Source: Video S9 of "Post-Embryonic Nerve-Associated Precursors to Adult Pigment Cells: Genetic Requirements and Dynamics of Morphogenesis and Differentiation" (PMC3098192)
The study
The authors ask where the precursors of adult zebrafish melanophores (black pigment cells) reside after embryonic life, and how they behave while the larval pigment pattern is replaced by the adult one. They use marker staining, dye labelling, mutants and time-lapse imaging.

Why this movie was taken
It is one of a set following single cells in trunks cut from Tg(mitfa::GFP) larvae and kept in culture. It is a side view of one greyscale panel. GFP (bright) is driven by the promoter of mitfa, a regulator of melanophore fate; xanthophores (yellow pigment cells) can also glow weakly in this channel. Melanophores contain melanin. A red label and arrow in the first frame mark the horizontal myoseptum. For these movies generally, images were taken every 20 or 30 min for 18-24 h; no clock or scale bar is visible in the frames supplied. The movie loops three times, so the same sequence repeats. Genotype is not stated for this clip; probably wild-type.

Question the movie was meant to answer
What do mitfa::GFP-expressing cells in this region do over time, and where are they relative to the horizontal myoseptum?

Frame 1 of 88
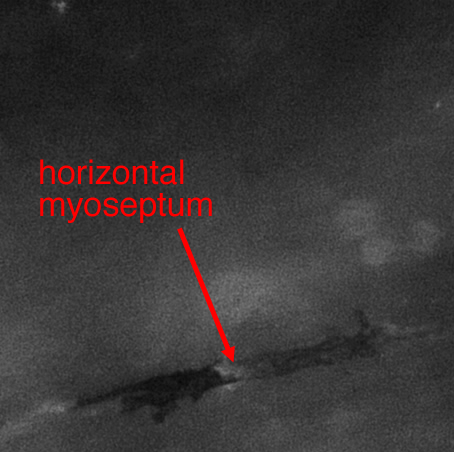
Two melanin-laden melanophores, probably of the larval lateral stripe, lie end to end along the horizontal myoseptum, the connective-tissue sheet that divides dorsal from ventral trunk muscle. Their melanin absorbs light, so they stand out as opaque, elongated cells with short, ragged processes, stretched along the septum as though following it. mitfa::GFP signal sits in the gap between them, at the arrow, and in thin strands running on past their outer ends. These could be unmelanised cells of the melanophore lineage or GFP-expressing parts of the melanophores themselves that melanin does not mask; one frame cannot separate the two.

Mitfa is a transcription factor that drives neural crest-derived cells toward melanophore fate, so its promoter can mark precursors before they make pigment. During the larval-to-adult transition, new melanophores arise from such precursors, and the myoseptum is one route by which they might reach the skin from deeper tissue. The culture tests whether GFP-positive cells emerge here, migrate, divide or melanise.

For now, the flank on the probably dorsal side of the septum holds no sharply outlined GFP-positive cell. The faint, rounded patches there may be weakly glowing xanthophores or cells below the focal plane.

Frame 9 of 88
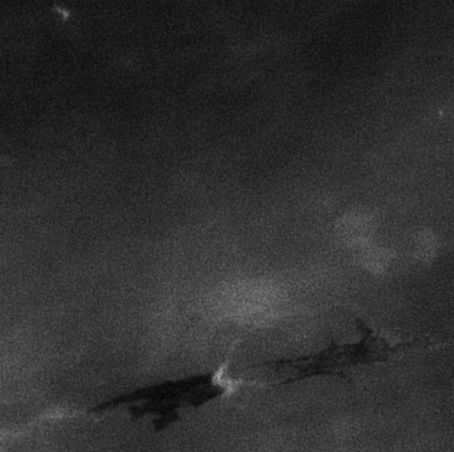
A GFP-positive cell at the myoseptum now looks active between the two melanophores. Its signal has become a bright, angular body, with one faint process reaching toward the flank and another running along the septum. Because the opening view is held still, this change probably spans a single 20-30 min step, fast enough for actin-driven protrusion but too fast to credit to new mitfa-driven GFP synthesis alone. The cell may be rising out of the septum or changing shape within it; a focus shift could also sharpen it.

The distinct body favours a separate, unmelanised cell of the melanophore lineage over an unmasked part of either melanophore, though its exact boundary is still unclear.

The melanophores also change, beyond a small drift of the whole tissue. Melanin withdraws from both ends of the darker cell and from the inner end of its neighbour, widening the gap. This could be process retraction or melanosome movement within processes that stay in place. No division or melanisation of the GFP-positive cell is visible.

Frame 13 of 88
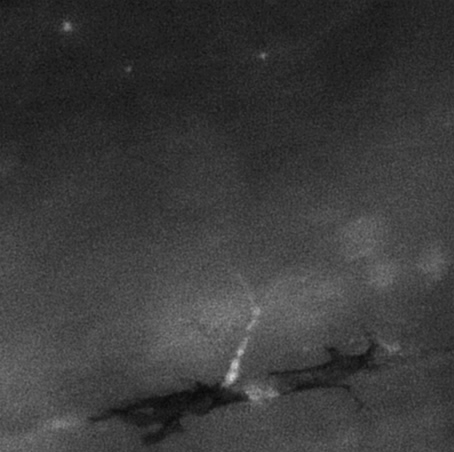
A GFP-positive cell is extending out of the myoseptum onto the probably dorsal flank, which supports the earlier idea of emergence. Its faint process lengthens in successive frames to more than half a melanophore's length, and its base then brightens and becomes beaded. Cytoplasm may be moving into a process laid down first, as in a cell following its leading protrusion, though the whole view also brightens by about 40% in the last step and exaggerates the gain. A thin filament now bends away from its far end, perhaps as the tip turns or explores a new path along tissue the frames do not show.

A second GFP-positive patch stays in the septum, so the single body described earlier may be two cells. No rounding or cleavage shows a division, and the darker melanophore's inner end has pushed back between the two parts, where its melanin could hide a connection. That re-advance makes its earlier withdrawal reversible. Neither GFP-positive part has visibly melanised.

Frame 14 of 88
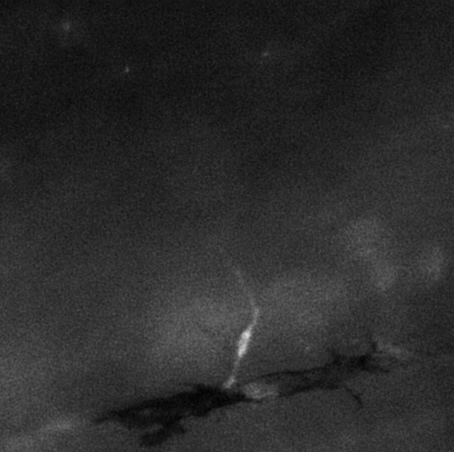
The GFP-positive cell is now moving its body out of the myoseptum, not just extending a process from it. The thick, bright part that sat at the septum has become a compact spindle partway up the process, about a fifth of a melanophore's length farther out, with a thin tail still running back to a small foot at the septum. This supports the earlier idea that cell contents follow a process laid down first. The spindle probably holds the nucleus, perhaps pulled or squeezed forward by actomyosin while the rear stays attached.

The leading filament has lengthened and is easier to follow, while its bend stays in place, so the cell probably keeps to a fixed path or adhesion point there.

The second GFP-positive patch keeps its place in the septum but loses about half its signal as the spindle forms, more than the general dimming of the view explains. Its contents may be passing into the migrating cell by way of the foot, which ends close enough to hide a link. Alternatively, melanin from the two melanophores, which now nearly meets along its edge, may be covering it. Whether it is a separate cell therefore stays open. Neither GFP-positive part has melanised.

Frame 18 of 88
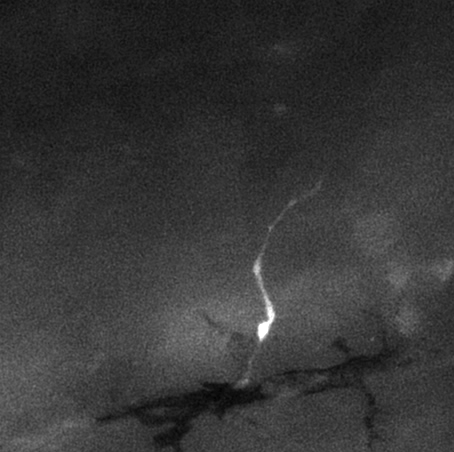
The GFP-positive cell is still migrating away from the myoseptum, and its body is catching up more slowly than its front. The leading process grows by roughly two-thirds of a melanophore's length. Its tip first abandons its original heading and turns the other way with little net gain, leaving a second bend, and then extends by roughly a fifth of a melanophore's length per step. Both bends hold their shape as the tissue drifts, which strengthens the fixed path or adhesion idea.

Behind it, the body shortens into a bright, rounded mass just below the first bend, while the process beyond thickens and the tail thins. The cell is probably contracting its rear and pushing cytoplasm forward, with the nucleus perhaps slowed at the turn. Its foot still holds the septum, so the rear has not let go.

The other GFP patch fades almost to background between two melanin margins of the neighbouring melanophore, while the migrating cell brightens. This weakens the case for a second cell: the patch may be a part of the migrating cell that has emptied, or a melanin-poor part of that melanophore. Both melanophores also spread melanin into ventral processes. No division or melanisation of the migrating cell is visible.

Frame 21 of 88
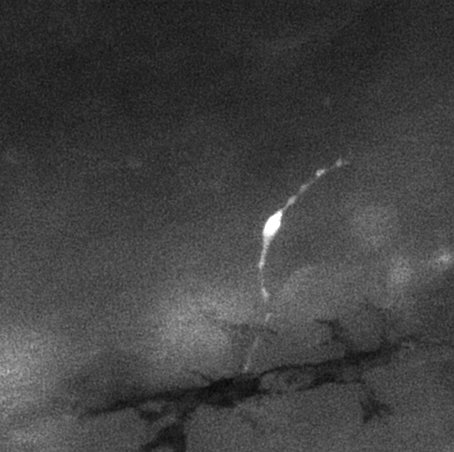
The GFP-positive cell has shifted from extending its front to hauling its body along the path. In three steps, probably 60-90 min, the body moves about two-thirds of a melanophore's length past both bends, while the tip gains only about a fifth. The body first stretches into two joined swellings, then gathers into one spindle. This is a passing deformation rather than division, as if the nucleus and cytoplasm were squeezing around the curve. Rear actomyosin contraction, front traction or both could drive it.

The body takes the curve its process laid down, the strongest support yet for path-following. The leading process becomes beaded, probably with cytoplasm or organelles moving into it.

Behind the body, the tail thins and breaks into segments, and the foot shrinks to a faint point at the septum. The rear may be detaching or leaving fragments, but thin links could be too dim to see, and a melanin-bearing process crosses one gap. The melanophores stay at the septum, with melanin showing in more dorsal branches, while the migrating cell remains unmelanised.

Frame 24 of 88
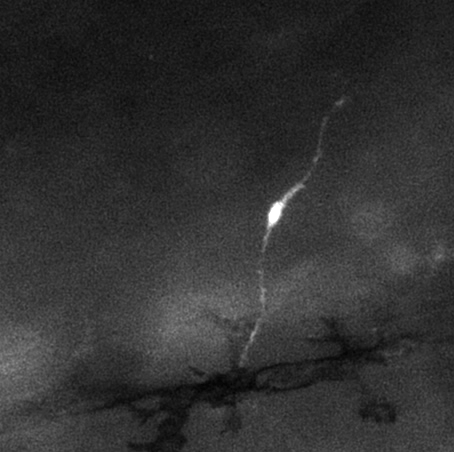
The GFP-positive cell has stopped hauling its body and is searching for a new direction with its front. The tip first gives up its outermost segment and gathers into a bright knob. A thin filament then grows from the knob on a steeper heading, away from the myoseptum, gaining over a third of a melanophore's length in two steps. Retraction, pause and regrowth suggest actin-driven probing, with the knob perhaps a store of membrane and cytoplasm that empties as the filament extends.

Once tissue drift is allowed for, the body barely advances. It slips back slightly while the tail behind it thickens and kinks, then recovers as the process ahead fills. Cytoplasm probably shifts both ways, with front and rear in a tug-of-war.

The tail again traces a nearly continuous thread to the septum, so my suggestion of rear detachment now looks wrong. The cell remains unmelanised and undivided, while one melanophore's ventral melanin becomes an isolated patch, perhaps by clearing from the process that links it.

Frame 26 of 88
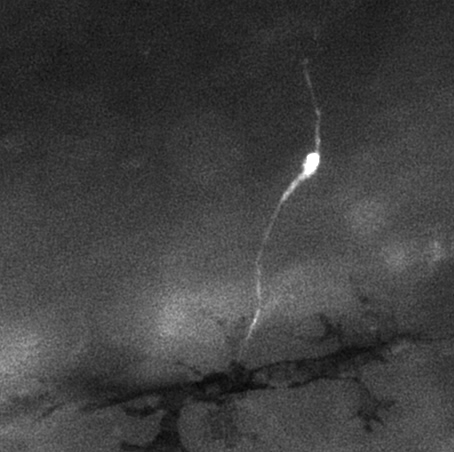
The GFP-positive cell ends its pause with a fast body jump, then chooses a new direction by branching. In one step the body follows the leading process around the curve for more than twice its own length, drawn out behind into a teardrop. It then holds still and rounds up. Such surge-and-stall movement suggests that tension builds before the nucleus and rear cytoplasm are released, probably by actomyosin contraction.

As the body surges, the front forks at an existing bend: the previous tip persists while a faint new branch turns the other way. By the next step the old branch has gone and the new one has lengthened, perhaps because its adhesions won the competition for actin and membrane.

The tail thins behind the surge, then becomes a smoother thread, perhaps refilling. Its end dims near the septum, where melanin may mask it, so release is unproven.

Melanin again links the isolated ventral patch to its melanophore, supporting melanosome movement through a persistent process. The migrating cell remains unmelanised and undivided.

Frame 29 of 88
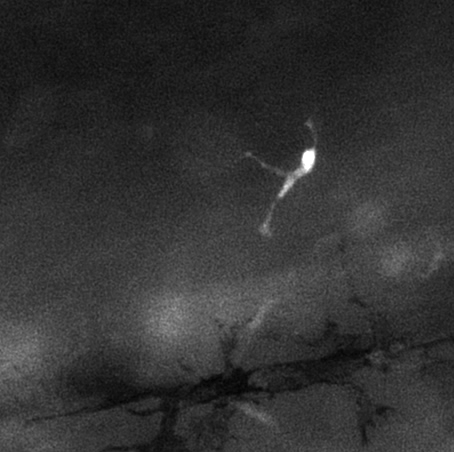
The GFP-positive cell has freed itself from the myoseptum and is drawing in both ends, so it now sits on the flank as a compact cell. Its tail goes fastest: in one step it loses its septal end and about half its length, and gathers into a bright knob, probably a retraction bulb of recoiled membrane and cytoplasm. The tail then shortens further to a faint, splayed end, and the part near the body thickens as contents flow back. This settles the release I left open.

The body barely moves, so the tail was not all that held it back. The leading process starts to shrink in the same step as the tail and continues, to about a third of its length, suggesting front adhesions fail as well. In the last step a new branch grows sideways from just behind the body, probably as the cell repolarises.

A blurred GFP streak dorsal to the septum runs at a different angle from the lost tail, so it is probably another cell or process, though a fragment is possible. A similar streak now shows ventrally. The migrating cell remains unmelanised and undivided.

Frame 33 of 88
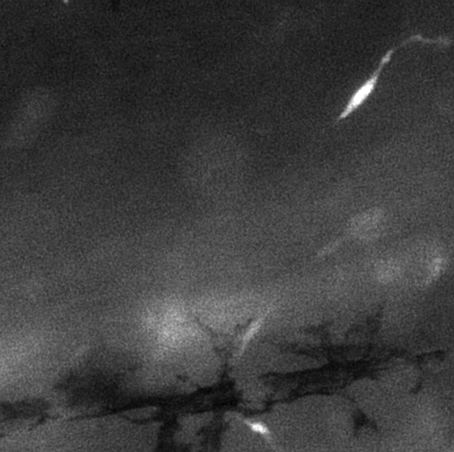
The GFP-positive cell has recommitted to one direction, and its body again follows the process it sends ahead. In one step the side branch disappears and the leading process regrows several body lengths, so my suggestion that the side branch marked repolarisation was wrong. The body then moves past a new bend, and the tail keeps that bend in place, which supports path-following. Next the body stalls and rounds up as it absorbs its tail, then advances as a spindle while the tip turns away. Front extension, body movement and rear withdrawal thus partly alternate, probably through actin-driven protrusion and actomyosin contraction.

Ventral to the septum, the blurred streak sharpens into a bright body with thin processes, probably a second precursor rising into focus or emerging. The dorsal streak stays put, making a migrating cell's fragment less likely. Melanin withdraws from between the melanophores, reopening their gap. No GFP-positive cell visibly divides or melanises.

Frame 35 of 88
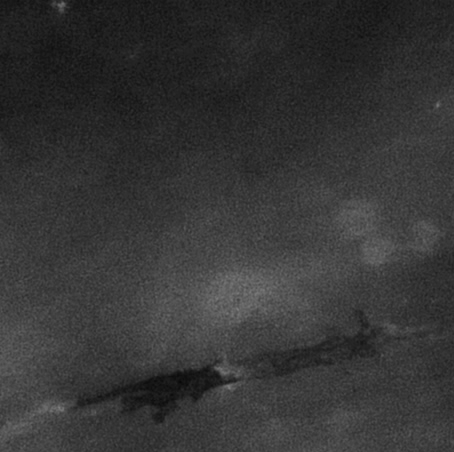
The GFP-positive cell ends the recorded sequence still migrating. In its last step the body advances by roughly its own length into the next bend and wedges into an angular shape there, while its tail stretches thin from a nearly fixed rear tip. The rear probably still adheres as front traction or actomyosin contraction drives the body forward. The ventral GFP-positive cell stays near the septum, its body slightly more compact.

The current frame is the movie restarting, so the cell's disappearance and the melanophores' compact outlines are not death, return or retraction. The restart does allow a before-and-after comparison: GFP signal began between the melanophores, and the tracked cell finished about two melanophore lengths from the septum, unmelanised and undivided. Meanwhile the melanophores stayed along the septum but gained branched melanin patterns. This supports the myoseptum as an exit route for a mitfa-expressing precursor, although its eventual fate remains untested here.

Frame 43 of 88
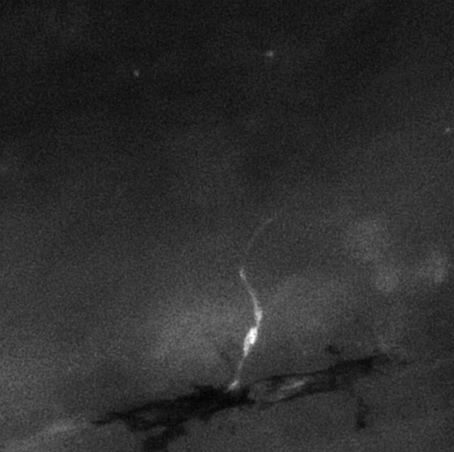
The replay shows the same emergence, not a second precursor leaving the myoseptum, so it adds no independent support for this exit route. It does clarify how the cell leaves. The GFP-positive cell reaches the first bend with a thin process before its bright body leaves the septum, then the body shifts outward, probably in one step, and pauses while the tip extends round the second bend. After probably 2.7-4 h the front has travelled at least three times as far as the body, so front extension and body movement already partly alternate during exit, probably through actin-driven protrusion and then actomyosin contraction.

The other GFP patch is brightest just before the body fills, then fades as the emerging cell brightens, losing most of its signal within about four steps. The cell may therefore draw part of its body from the patch, which would make the two one cell. Melanin spreads along both edges of the patch at the same time, however, so masking, or a melanin-poor part of the neighbouring melanophore, would look similar.

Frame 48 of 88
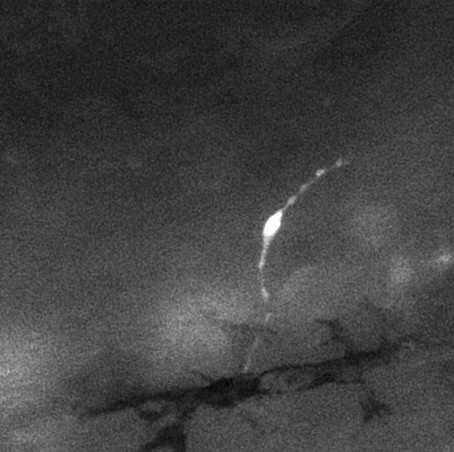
The replay again brings the GFP-positive cell around its first two bends, so this is the same migration, not fresh evidence. It does show the order more clearly. The front advances first, gaining roughly a third of a melanophore's length over two steps while the body rounds up below the inner bend. The body then makes its largest advance, straddling both bends as two joined swellings, while the tip stays almost still. Over the next two steps it regathers into a spindle and moves only slightly more slowly. New front adhesions may need to hold before actomyosin can haul the nucleus and cytoplasm forward.

The S-shaped curve flattens progressively as the body passes and its tail thins, so the cell is probably pulling its own process straighter. I overstated the fixed path earlier: the route guides the body but yields to tension.

Melanin spreads into dorsal branches and partly crosses the tail, so its gaps do not prove breakage. The cell remains unmelanised and undivided.

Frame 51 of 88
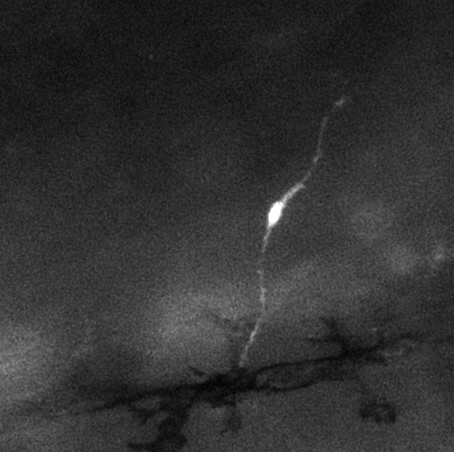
The GFP-positive cell again pauses its body while its front finds a steeper heading. This is the replayed search, not a second one, but the order of events now shows how the cell may supply it. The tip first pulls back into a knob. A filament then sprouts from the knob while the process behind it is at its thinnest, so early growth probably draws on membrane and cytoplasm stored at the tip rather than on flow from the body. One step later the knob has gone and the filament is longer, which supports the store idea.

The body slips back as the tail thickens and kinks, then recovers as the tail thins and straightens. The kink suggests slack, so the front probably lost grip briefly and then pulled again, though rear contraction could also contribute.

The tail still reaches the septum, and the cell remains unmelanised and undivided.

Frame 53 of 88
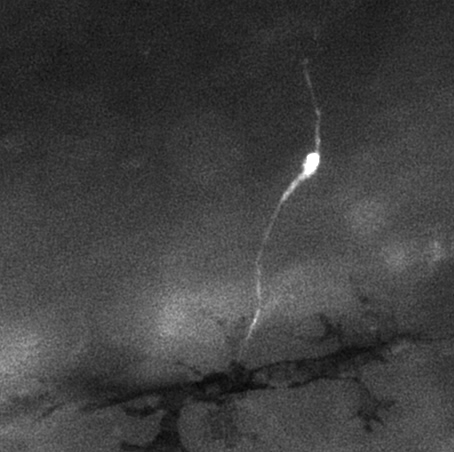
The GFP-positive cell surges and then re-aims its front. This is the replayed body jump, but it adds detail on how one branch replaces another. The old tip barely advances as the body jumps toward it. Its branch brightens instead, probably as cytoplasm is pushed forward, yet it is gone one step later while the fainter new branch nearly doubles in length. The fuller branch therefore does not win, which favours adhesion or local actin growth over cytoplasmic supply as the deciding factor. Once the old branch goes, the new one swings closer to the line of the process behind it, as if the two arms had been pulling against each other.

Just behind the surging body the tail nearly empties, then becomes continuous again while the body stalls, so some contents probably flow back. Its septal end dims, perhaps an early sign of the release seen soon afterwards in the first pass, though melanin may mask it. The cell stays unmelanised and undivided.

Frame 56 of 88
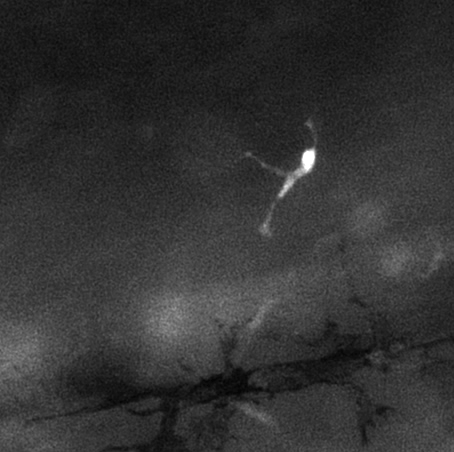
The GFP-positive cell releases from the myoseptum and withdraws both ends. This is the replayed release, but it shows that the two ends fail differently. The rear recoils abruptly: in one step the tail loses nearly half its length and gathers into a knob near a former kink, perhaps where a remaining adhesion caught it. One step later the knob has emptied, the tail end is splayed and the part behind the body is thicker. The tail end then holds still, probably because it has re-gripped. The front instead shortens in every step, suggesting continued disassembly or slipping rather than one break.

The thickened region bulges briefly on one side, then sends its branch out from the other. Returned cytoplasm and membrane could supply these trial protrusions, though local actin growth probably sets their direction.

A faint part of the dorsal streak seems to meet the tail before release, which further weakens the fragment idea. The cell remains unmelanised and undivided.

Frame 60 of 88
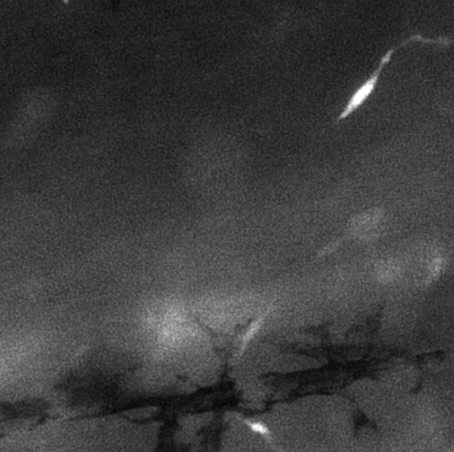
The GFP-positive cell repolarises and moves off in alternating steps. This is the replay, so it is not a second migration, but it shows where the front restarts. The side branch vanishes as the leading process shoots out several body lengths, with a small swollen elbow close to the former tip. Regrowth probably started there from a surviving adhesion, so the earlier retraction did not dismantle the whole front.

The tail's splayed end also goes in that step, so any re-gripping was brief. Body and tail then advance together while the tip barely moves. Next the body stalls and becomes compact and brighter as it takes in its tail, before stretching forward as the tip extends around a new turn. Recovered cytoplasm and membrane may supply that advance, with actomyosin probably driving rear retraction.

The ventral GFP-positive cell more than doubles in contrast over these steps and shows processes. Blurred GFP structures dorsal to the septum brighten by only about half to two-thirds, and the melanophores' melanin edges grow no sharper. That uneven change suggests the cell is itself rising toward the surface, though a small focus shift could contribute. No division or melanisation is visible.

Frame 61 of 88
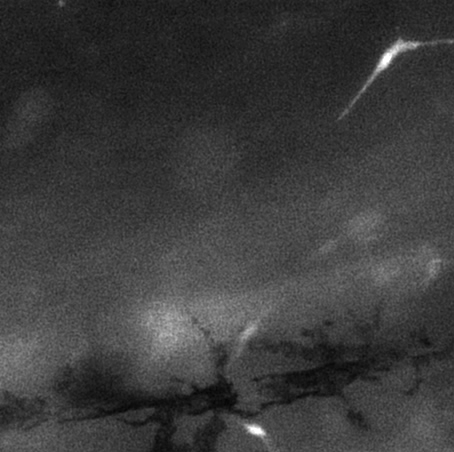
The GFP-positive cell hauls its body forward while its rear holds on. This is the replayed final step, but it says more about where the force comes from. The body travels about its own length along the leading process and wedges at the turn, while the rear tip barely moves, so the tail is drawn out from a short taper into a thread longer than the body, at least a fourfold stretch. A tail contracting behind the body should shorten, so the force here probably comes from front traction or actomyosin pulling ahead of the nucleus. My earlier emphasis on rear contraction fits this step poorly.

The body's bright core becomes smaller as the process just ahead fills, probably because cytoplasm is shared forward and into the tail. The rounded arch ahead becomes a sharper corner leading into a straighter process, consistent with tension. The front now runs out of view, so its growth cannot be measured.

The ventral GFP-positive cell stays near the septum. Neither cell visibly divides or melanises.

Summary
Adult zebrafish melanophores arise from precursors that can express mitfa before making pigment. Here one mitfa::GFP-positive cell leaves the horizontal myoseptum for the flank, probably dorsally. Allowing for the held opening and the loops, the movie covers 26 steps, probably 9-13 h at 20-30 min each.

The cell sends out a thin process first. Its body leaves the septum by probably 2-3 h (frame 14), rounds the first bends by 4-6.5 h (frame 21), then stalls while the tip searches. After a surge and a branch switch at about 6-9 h (frame 26), the tail releases from the septum one step later, by 6.5-9.5 h (frame 27). The cell draws in both ends, regrows its front and moves on until recording stops (frame 34). Actin-driven protrusion and actomyosin pulling probably alternate.

A second GFP patch in the septum fades as the migrating cell fills (frames 12-16), so it may have been part of that cell, or been covered by melanin. Two melanophores stay along the septum while their melanin spreads into branches and partly withdraws. A ventral GFP streak shows from frames 27-29 and becomes a bright body, nearly quadrupling in contrast from frame 29 to 34.

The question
The movie answers this partly. It shows clearly that one GFP-positive cell starts at the septum between two melanophores (frames 1-9), exits (13-18), detaches (27) and ends about two melanophore lengths away (33-34). Frames 35-61 replay this and add no second case. A separate clip from the same study, of an erbb3b mutant, marks another GFP-positive cell emerging near the horizontal myoseptum. No GFP-positive cell here visibly divides or melanises.

The ventral cell stays near the septum. It brightens much more than nearby structures, so it is probably rising toward the surface, but a small focus shift could contribute. Whether the migrating cell came from deeper tissue is not visible, although a commentary on the study describes such precursors as nerve-associated and perhaps able to make iridophores as well as melanophores (PMC3098193). Its fate is untested too. Xanthophores can glow weakly, but its bright signal and migration better fit a precursor, in one explant of unstated genotype.

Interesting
1. The body follows its process in surges. The tail stretches at least fourfold during the last advance (frames 33-34, repeated by 60-61), suggesting that force acts ahead of the nucleus. The movement is clear; the mechanism is a guess. Imaging nuclei and myosin, with local laser cuts to the process or tail, would test it.

2. Front choice may not depend on cytoplasmic supply. At the fork near frames 25-26 (replayed at 52-53), the brighter branch disappears while the fainter one nearly doubles. I am moderately sure of the replacement, from one event. Faster imaging of actin and adhesions, with labelled nerves, vessels and matrix, could show what selects the branch and whether the route is a physical track.

3. Melanophores redistribute melanin while staying in place. Compact outlines become branched between frames 1 and 33. In the erbb3b mutant clip, melanophores also begin compact and branch within the first few frames, so spreading may be common in these explants. Sympathetic signals through alpha2-adrenoceptors aggregate melanosomes (PMC1657052), so loss of nerve input might favour dispersal, but process growth would look similar. A membrane label would separate these, and epinephrine, which draws melanin toward the cell body in this species (PMC3667786), should reverse dispersal.

